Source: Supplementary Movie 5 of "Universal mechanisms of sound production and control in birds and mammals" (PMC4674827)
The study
The authors remove the syrinx (the avian vocal organ, where trachea and bronchi meet) from euthanised birds of several species, mount it in a chamber, drive it with controlled bronchial and air sac pressures, and record tissue motion and sound.

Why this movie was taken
It is the cockatiel (Nymphicus hollandicus) example. This syrinx is too optically dense for light to be shone through it, so the caption describes a view from the tracheal side through an endoscope. The structures of interest are the lateral vibratory masses (LVMs), paired tissues in the syrinx wall. No fluorescent marker or genetic change; greyscale high-speed video. A title card reads "Sound production mechanics, cockatiel syrinx"; a later frame shows a dim circular field. Recorded at 5,000 frames per second (0.2 ms per recorded frame); the caption gives two slowing factors, 167 and 670 times, so playback speed is uncertain, and frames may be repeated. No scale or clock is given.

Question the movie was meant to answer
How, if at all, do the LVMs move during sound production, and do their parts move together or at different times?

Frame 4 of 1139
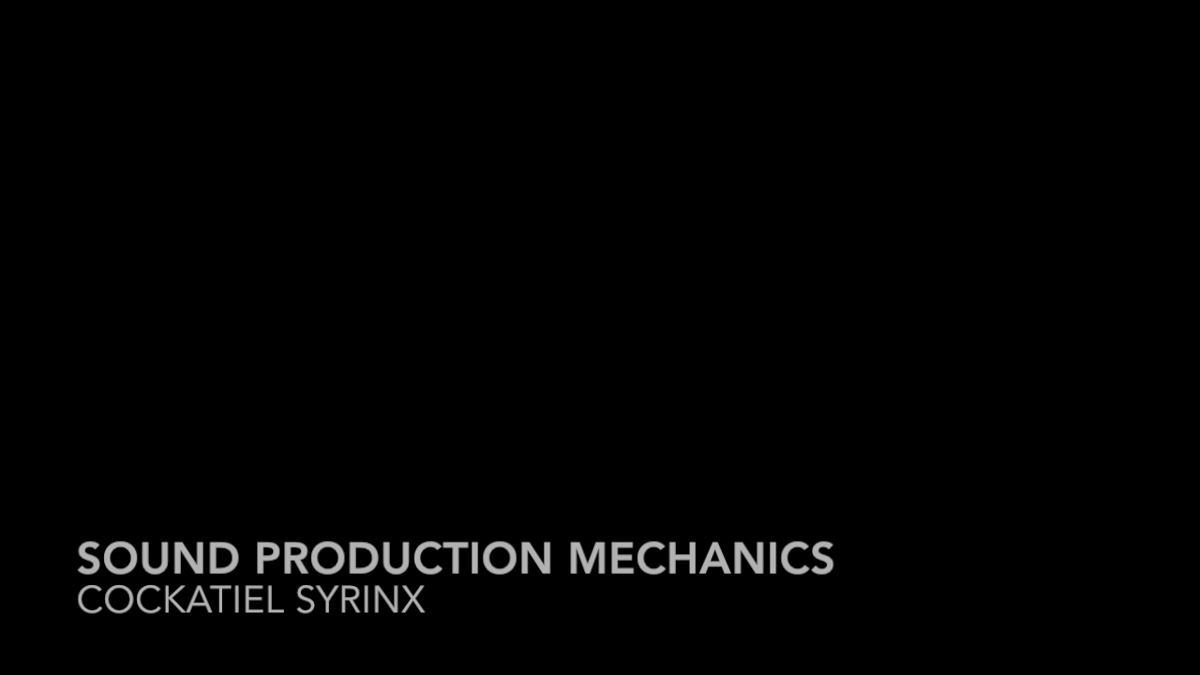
The cockatiel's syrinx sits where the trachea meets the bronchi, inside an air sac, and turns airflow into sound. In parrots, other anatomical work shows paired lateral membranes facing each other across a single slit-like airway, with no bony bar dividing it; here these are the lateral vibratory masses (LVMs). In a living bird, expiratory muscles raise air sac pressure and drive air through the slit, while syringeal muscles set the LVMs' position and tension. This organ comes from a euthanised bird, so the brain drives no muscle, and any oscillation must come from imposed pressures acting on the tissue's mass and elasticity.

The experiment can separate two ideas: a whistle, in which the airflow itself oscillates and the tissue need not vibrate, and flow-induced vibration, in which the LVMs repeatedly open and close the airway, as human vocal folds do. If their upstream and downstream edges move out of step, the gap's shape differs between opening and closing, allowing net energy to pass from air to tissue. From the tracheal side, the endoscope should see the downstream edges best.

The frame is only a title card and shows no tissue, so whether the LVMs are resting, pressed together or vibrating is unknown.

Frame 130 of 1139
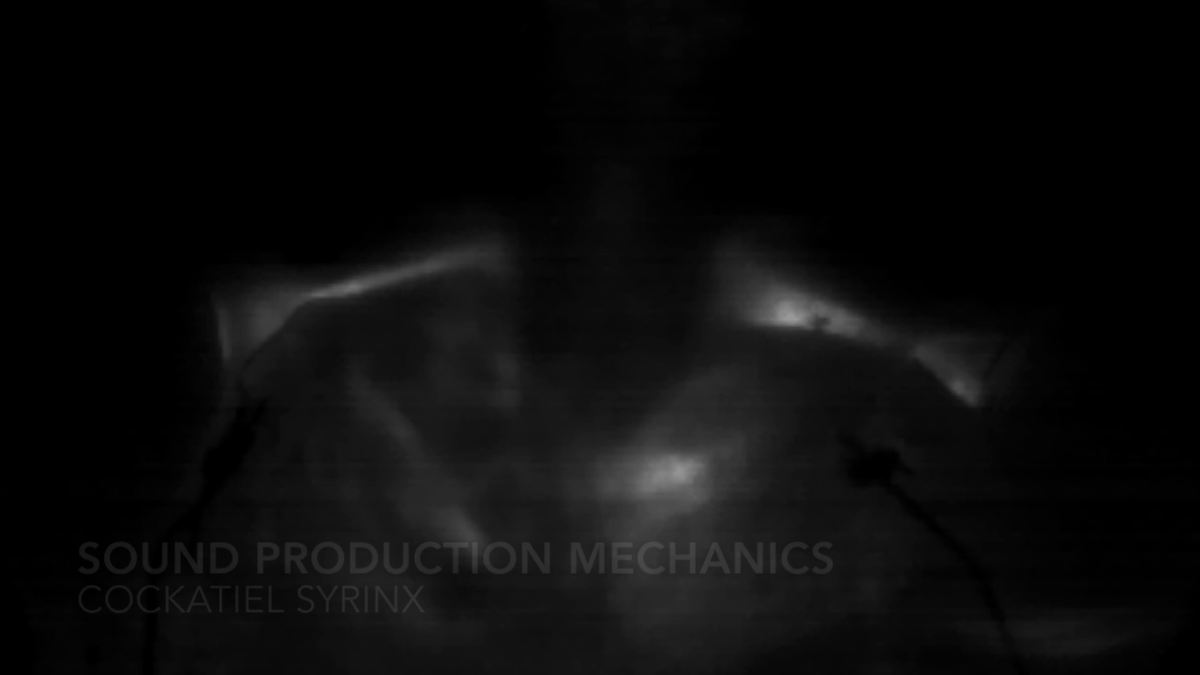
The syrinx comes into view without visible movement: its tissue edges hold the same positions while the picture brightens, and that brightening is the title fading into the recording, not a response to pressure. Two roughly mirror-image sides flank a dim midline, probably in an external view with the trachea above and the bronchial side below. The dark knotted strands on each side look like mounting sutures, though vessels are possible.

If so, we are seeing the wall that carries the LVMs, not their edges facing the airway. In parrots, other work shows that paired muscles move the syringeal cartilages to bring the membranes together or apart and change their tension. Here, with no nerve drive, the mounting, tissue elasticity and imposed pressures would set that posture.

Still outer edges do not rule out vibration inside. Small cyclic motion could be hidden by the opaque wall or missed between these frames, so neither mechanism is favoured yet.

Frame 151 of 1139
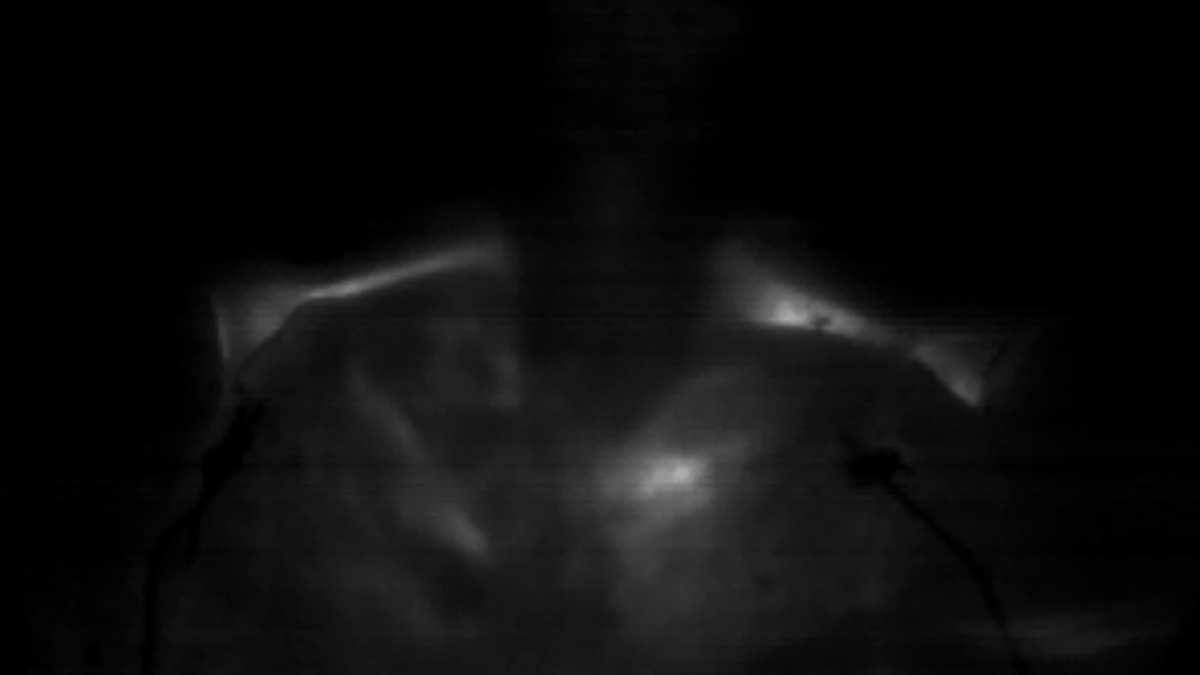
The syrinx holds its overall posture, but its thin upper membranes already tremble very slightly. On both sides the membrane shifts back and forth between alternate views 0.4 ms apart, by only about 0.2% of its length, while the suture-like strands stay put. The bright patch beside the midline alternates in intensity by about 2% with the same timing, so this is tissue motion rather than flicker of the whole picture.

If each movie frame is one recorded frame, the tremor repeats about every 0.8 ms, near 1.25 kHz. A faster vibration undersampled by the camera could look the same. The interval lasts only about 4 ms, too short for a slow change in pressure to reshape the organ noticeably.

Air pressure fluctuations are probably shaking the most compliant membrane, while cartilage and mounting hold the outer wall. Either a faint LVM vibration inside or an oscillating airflow could supply those fluctuations, so the mechanism remains open.

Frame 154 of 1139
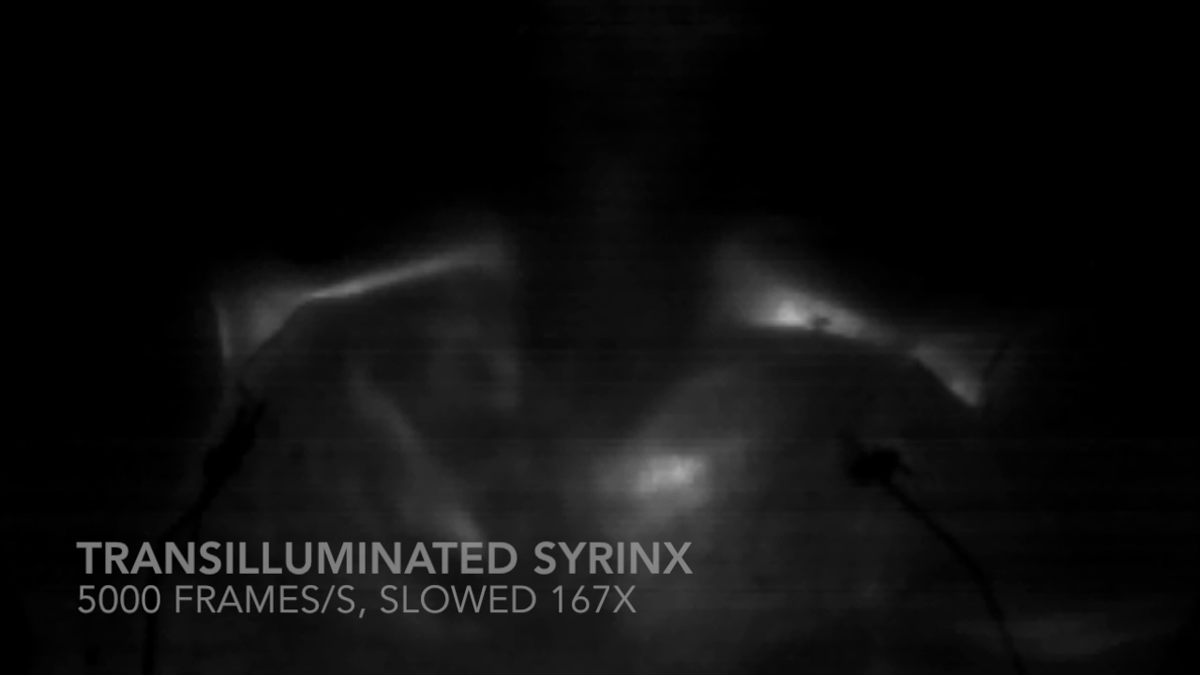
The syrinx keeps its posture, with no displacement of its outer edges or the suture-like strands large enough to see. The label says this view is transilluminated: the signal is light that has crossed the organ. Brighter areas are therefore probably thinner membrane, and the dark regions thicker muscle, cartilage or overlapping tissue.

This means LVM motion could show as changing transmission, because a narrowing airway or thickening fold alters the tissue in the light path. The bright patch beside the midline dims a little, which fits the faint tremor seen just before, but over so few frames it adds no evidence of its own. The dense tissue also blurs any edge of the LVMs.

At 167 times slowing, ordinary 30-frames-per-second playback makes each movie frame one recorded frame. This interval is then about 0.6 ms, less than one cycle of the tremor, so it cannot show whether the motion is growing.

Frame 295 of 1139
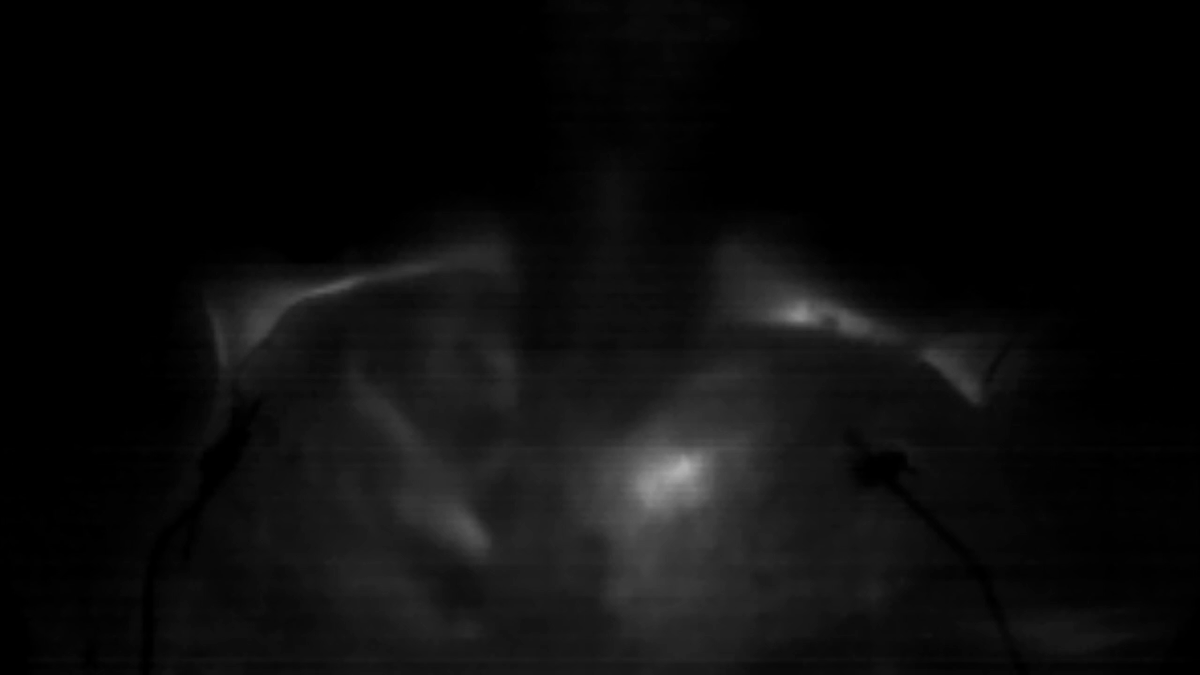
The syrinx begins to vibrate strongly: its faint tremor grows into a full oscillation. Around frame 170 the upper membranes still look straight; by frame 185 one membrane plainly kinks in alternate views, and by about frame 205 the kink is deep. That growth takes roughly 7 ms, or about nine cycles. At first the two sides act together: as one membrane kinks, the opposite one narrows and the bright patch beside the midline brightens, then all three reverse. The suture beside the kinking membrane stays put, so this is local bending rather than a shift of the whole organ.

The rhythm starts near 1.25 kHz and drops to about 1.1 kHz by the end, if no faster motion is being undersampled. After about frame 215 successive cycles stop matching, and a rounded outline appears in some views of the deeper tissue.

With no nerve drive, rising pressure or flow probably carried the tissue past a threshold at which each cycle gains more energy from the air than it loses. That fits flow-induced vibration, although a growing airflow oscillation could also shake the membrane passively, so a whistle is not excluded.

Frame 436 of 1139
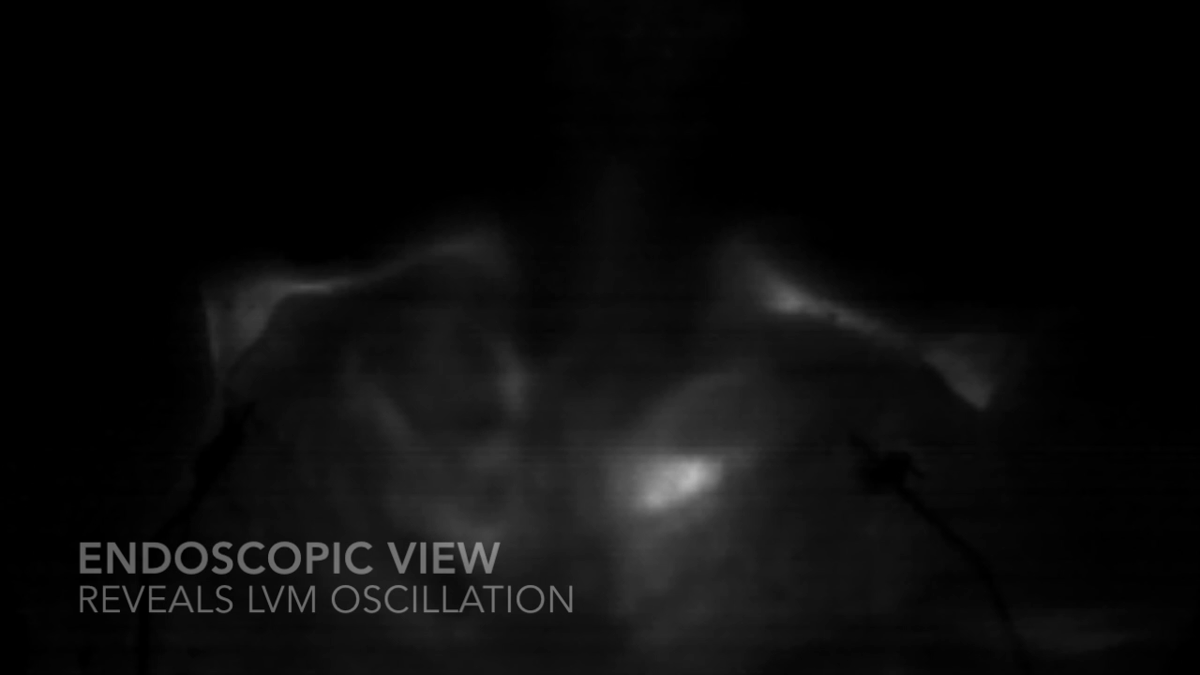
The syrinx wall has settled into a sustained oscillation in which successive cycles differ. The basic cycle repeats about every 0.92 ms, near 1.09 kHz, but the full pattern repeats only after two cycles, about 1.85 ms or 540 Hz. One upper membrane follows the slower rhythm strongly, sagging deeply in one cycle and much less in the next. The opposite membrane and the bright patch beside the midline follow mainly the faster one. The deeper tissue changes too: an oblique bright streak alternates with a rounded outline whose bright edge faces the midline, and neither belongs to only one membrane shape, so the parts do not move in lockstep.

This alternation developed from an oscillation whose cycles had first been alike, which suggests a period-doubled vibration, as can arise when two coupled masses are unequal. Pressure changes inside the airway probably drive these walls and elasticity restores them, with no muscle contraction needed.

The movie's label says no LVM kinematics are visible here, so the deeper changes may be outer wall or folds overlying the LVMs. Wall motion alone cannot separate a whistle from LVM vibration. The new label announces that the endoscope reveals LVM oscillation, but that view has yet to appear.

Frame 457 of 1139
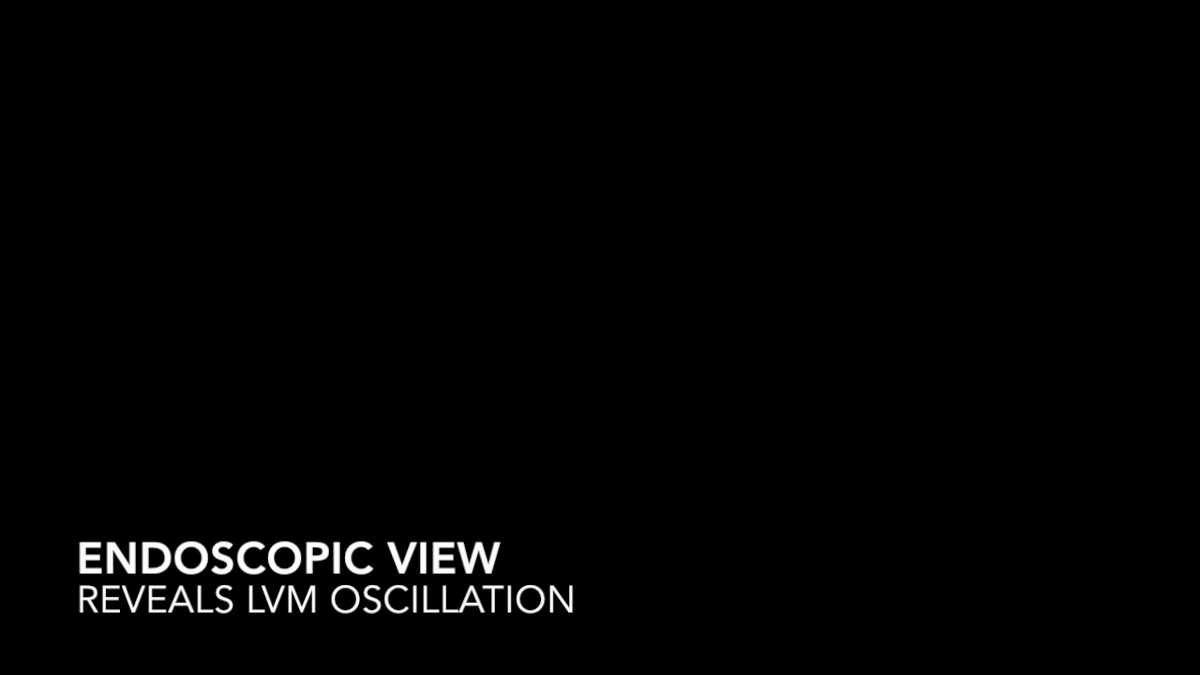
The syrinx wall goes on oscillating right up to the cut, and its two sides keep different rhythms. With one upper membrane kinked, the other is narrow at its midline end. That second membrane then broadens while the first is still bent, narrows again as the first begins to flatten, and is broad once more when the first is straight. One side thus narrows twice for each full bending cycle of the other, and the bright patch beside the midline brightens with each narrowing.

The full sequence repeats about every nine movie frames, roughly 1.85 ms or 540 Hz, with the side that narrows twice running near 1.08 kHz. Vibration faster than 2.5 kHz would be disguised at this recording rate. Unequal tension or mounting could make one side respond only at every second pulse, or a pressure disturbance could reach the two walls differently. This difference is in the outer wall, so it does not show that LVM parts move at different times.

The dimming and blackout are an editing fade, not oscillation stopping. The LVMs themselves remain unseen; rhythmic opening and closing of their edges in the endoscopic view would favour flow-induced vibration.

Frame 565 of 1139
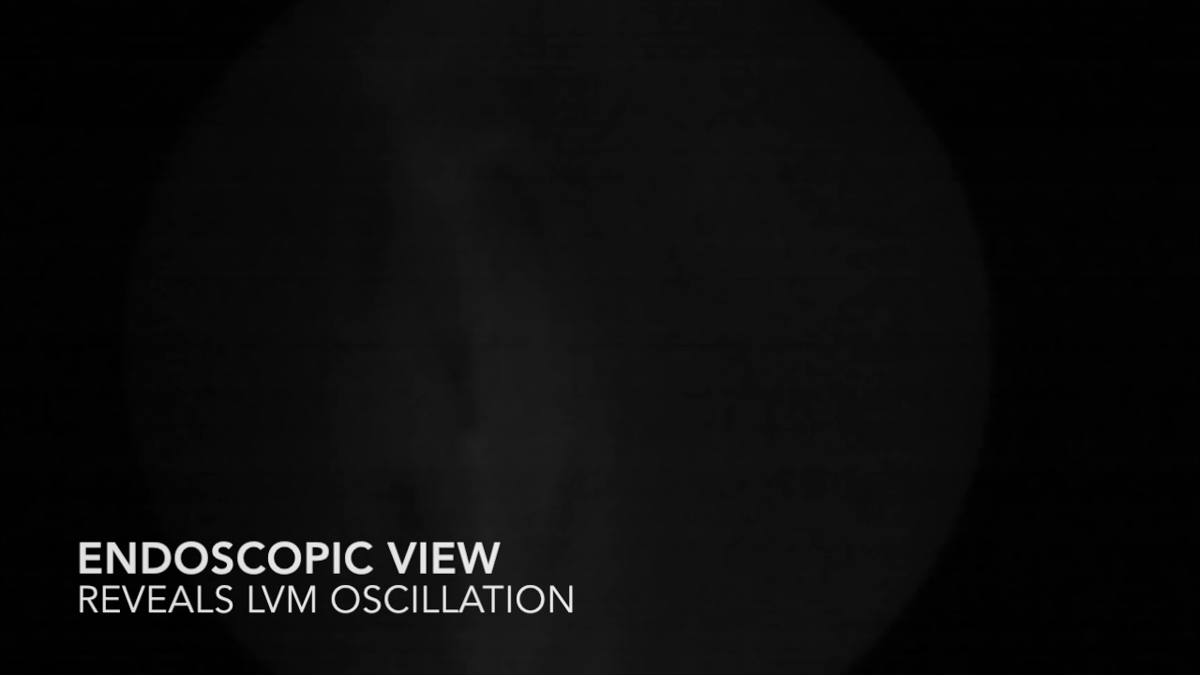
The cockatiel's airway now comes into view from the tracheal side, looking upstream toward the LVMs. Two faint, paler bands of tissue run lengthwise and nearly meet along a narrow, broken dark line. They are probably the downstream edges of the two LVMs, with the line as the slit between them, though mucus, a fold or shadow could look similar at this brightness. If so, the LVMs lie close together, a posture in which modest flow can push compliant edges apart and elastic recoil can return them.

The tissue is only emerging through an editing fade, so no opening, closing or lag between parts can be claimed yet. This is also a separate view, so its timing cannot be matched to the wall's rhythm. The caption's 670-fold slowing may apply here; at 30 frames per second, each recorded frame would then appear about four times, making one movie frame roughly 0.05 ms.

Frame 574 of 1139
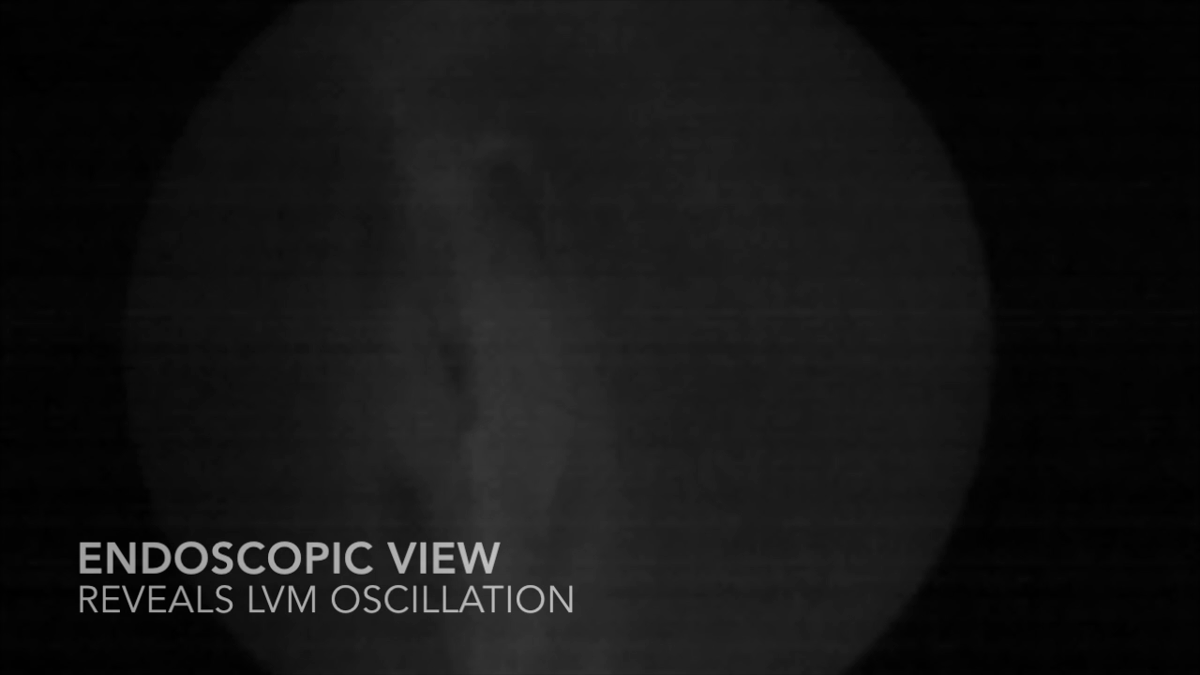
The LVMs are probably lying nearly in contact here, with only a small gap left between their tracheal edges. As the title fades, the two pale bands sharpen and a short dark opening persists between them while the rest of the line is closed or too dim to resolve, which strengthens the reading of a slit between paired tissues. The darker hollows near each end of the slit stay in place, so they are more likely folds or recesses than moving edges.

The gap looks thinner and shorter midway, then darker and longer at the end. A fade that steadily raises contrast should not by itself make a gap shrink first, so slight closing and reopening is possible, but the change is close to the compression noise, and I would not call it a cycle. If the 670-fold slowing applies, only about two recorded frames (roughly 0.45 ms) have passed, too few to show a rhythm or a lag between parts.

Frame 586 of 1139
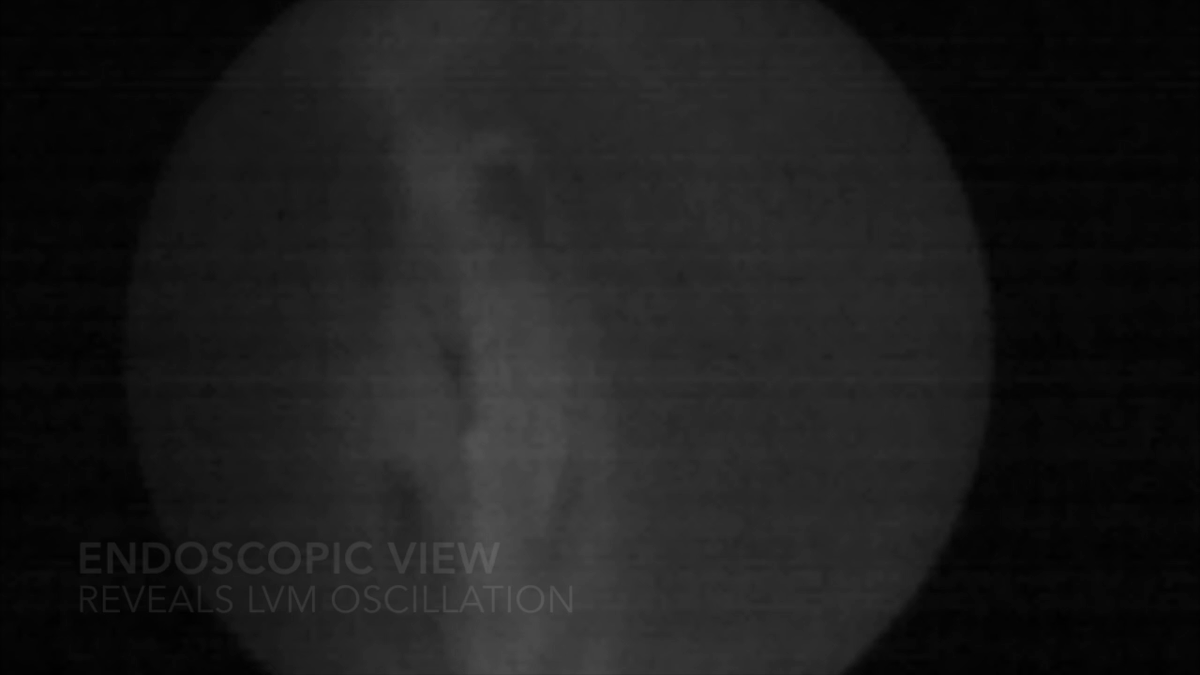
The LVMs probably narrow the slit between their tracheal edges and then let it reopen. The short dark gap is clear at first, thins to a faint line about halfway, then returns as a longer, tapered opening. The tissue was still brightening as the gap faded, so the editing fade does not explain it easily. Because a similar narrowing appeared in the previous interval, I now lean toward real edge motion, though it remains small and close to the noise.

The recesses near the slit's ends and the small bulge at the gap's lower end hold their places, so any movement is local to the edges rather than a shift of the endoscope or organ. With no nerve drive, air pressure probably parts the edges, and elastic recoil, perhaps helped by falling pressure in the gap, draws them together. That favours flow-induced vibration, but two weak narrowings cannot establish a frequency, full closure or a lag between parts.

